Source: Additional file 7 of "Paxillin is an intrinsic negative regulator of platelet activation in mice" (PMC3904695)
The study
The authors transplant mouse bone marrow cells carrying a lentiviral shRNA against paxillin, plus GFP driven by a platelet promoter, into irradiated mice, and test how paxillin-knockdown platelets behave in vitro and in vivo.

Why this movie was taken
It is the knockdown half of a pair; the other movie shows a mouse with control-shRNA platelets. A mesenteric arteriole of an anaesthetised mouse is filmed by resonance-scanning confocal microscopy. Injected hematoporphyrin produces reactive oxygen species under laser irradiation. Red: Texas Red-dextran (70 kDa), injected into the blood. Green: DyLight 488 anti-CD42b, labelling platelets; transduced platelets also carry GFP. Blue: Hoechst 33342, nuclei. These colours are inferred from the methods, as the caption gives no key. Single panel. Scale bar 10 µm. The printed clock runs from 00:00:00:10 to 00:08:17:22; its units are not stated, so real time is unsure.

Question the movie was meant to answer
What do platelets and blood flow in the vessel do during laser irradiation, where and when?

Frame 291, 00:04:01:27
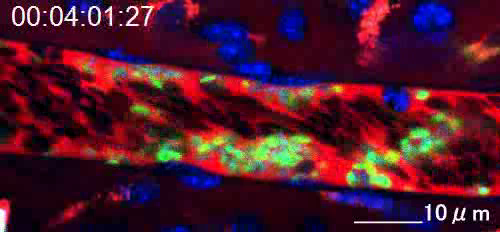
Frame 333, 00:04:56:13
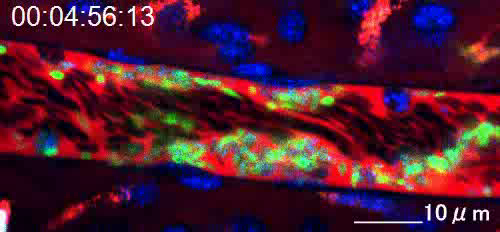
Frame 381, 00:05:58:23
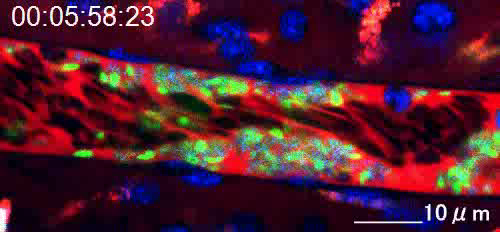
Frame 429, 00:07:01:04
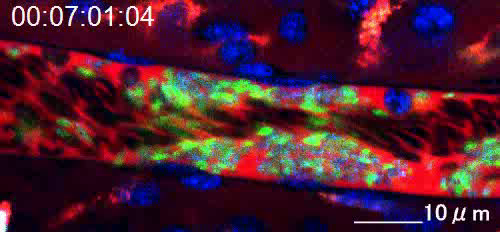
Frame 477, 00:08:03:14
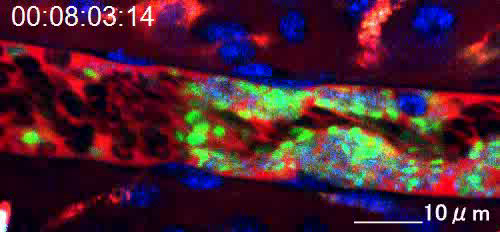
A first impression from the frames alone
Cohesive platelet masses slide along the wall as units, and faster once the lumen is bridged. Seen: the dome moves roughly 16-18 µm and an upper mound over 20 µm downstream by my notes, keeping recognisable internal patterns, while adjacent wall nuclei stay nearly still. Slip speeds up after platelets span the mouth (about frame 450 on). Inference: platelet-platelet bonds outlast platelet-wall bonds, and pressure across the plug drives the slip. Loss of paxillin could weaken integrin-cytoskeleton anchorage, or raise αIIbβ3-mediated cohesion. A single vessel cannot separate these, and a larger thrombus also bears more force.

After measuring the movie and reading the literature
Platelet clots creep, then slide when bridged
In one small artery with paxillin-depleted platelets, clumps on both walls first crept and sheared downstream and then, as a platelet bridge formed across the vessel, slid along the wall several times faster without falling apart; the force behind this and any role of paxillin are untested.

In this arteriole platelets build a dome on the lower wall and mounds on the upper wall. The first reader said these slide downstream as units, faster once platelets span the lumen. The motion is real; the cause is open. Pressure, flow speed, 3D shape and matched controls could not be tested.

From frame 381, 15 of 15 platelet windows moved downstream and were faster after frame 446; 12 at least doubled, while 0 of 5 tissue nuclei did. Among well-tracked windows all 10 doubled, median 1.9 to 9.1 µm/min. These overlap and belong to one event in one vessel. Close to the lower wall, 7 of 7 windows also sped up, though tracking there is rougher. Platelet features form parallel streaks that bend together near frame 450 on both walls, so front recruitment cannot explain the movement. The dome travels 12-15 µm from frame 291, somewhat under the reader's figure.

The speed change falls at frames 446-449, as a platelet curtain closes across the channel. A briefer bridge at 398-401 produced only a small, passing rise, so bridging is a likely rather than proven trigger.

Two details change the reading. Before bridging the dome's top outruns its lower part, so it shears and creeps; late on all heights move at about 10-11 µm/min. And it is not one rigid block: front clumps lag and the mass packs against them. A leukocyte resting on the upper wall is carried 5 µm.

I infer a weakly anchored, cohesive mass that creeps under drag and slips as the lumen closes and pressure acts across it. Red-cell correlation did not show that upstream flow stopped. Contraction may add to it, since Pxn-KD platelets retract clots more, but no tracked piece moves upstream.

Paxillin cannot be credited. The one control vessel has small aggregates and never bridges. Its aggregates creep 0.4-2.1 µm/min; 7 of 8 poorly tracked windows were also faster after 446, mostly matched by motion of its arrested leukocytes. Size and near-occlusion could explain the difference, and Fig 4's greater spreading argues against simply weaker anchorage.

The paper reports only thrombus area. The nearest work I opened describes thrombi detaching in β3-mutant mice. What is left as new is a measured creep-to-slip change near bridging, seen once.

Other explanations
1. Size and near-occlusion alone, no genotype effect. For: control thrombus is far smaller and never bridges; its rear aggregate creeps 2.1 µm/min, like the KD dome before bridging. Against: nothing decisive. About 75% as the reason the movies differ.
2. Platelet contraction. For: Pxn-KD increases clot retraction (Fig 4C-D); front lags rear. Against: contraction should pull the front upstream, yet 15 of 15 windows go downstream. Contributor 30%, main cause 10%.
3. Gradual growth past a drag threshold, with bridging coincident. For: the 398-401 bridge gave little; upper left already moved 5.6 µm/min before 446. Against: the sharp break at 446-449. About 25%.
4. Rear loss plus front recruitment. For: platelets do join at the rear and upstream edge. Against: internal features translate with the mass (NCC about 0.98). About 3%.
5. Drift, focus or codec. For: near-duplicate frames and block refreshes; the control shows tissue motion. Against: KD nuclei 0 of 5 moving. About 2%.
6. Endothelial surface moving with the clot. For: the leukocyte moves. Against: wall nuclei fixed; membrane or glycocalyx not visible. About 8%.

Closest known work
Nearest opened: PMC5576334, β3 DiYF mice: large carotid thrombi detach and wash away, attributed to loose platelet-platelet bonds. Same: thrombus instability under flow with altered integrin signalling. Differs: detachment, not continued sliding in contact; no speed change at bridging.
PMC3904695 (opened): source; same vessels, area only.
PMC10771506 (opened, passages): flow forces on laser-injury clots that deform, contract and embolise; no wall slip in the passages read.
PMC5852038 (opened, passages): single-platelet translocation, not whole masses.
PMC3788741 (opened): searched words gave no match.
PMC8745592 (abstract only): Syk and thrombus stability.
Left as new: a measured creep-to-slip change near bridging, in one vessel. Ten searches found no open report of it; much of the field lies outside this open set.

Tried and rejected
Unconstrained small-patch tracking drifted; small-patch static controls scattered 6.6-6.9 px, so larger boxes were used (nuclei at most 4 px). A box including wall nuclei gave false zero dome motion. First dense run gave no output. First control drift correction used the wrong target. Red-cell correlation did not establish arrested flow. A bridging trigger at 398-401 was sought and not clearly found. An automatic lower-wall line was imperfect near x 300-330.

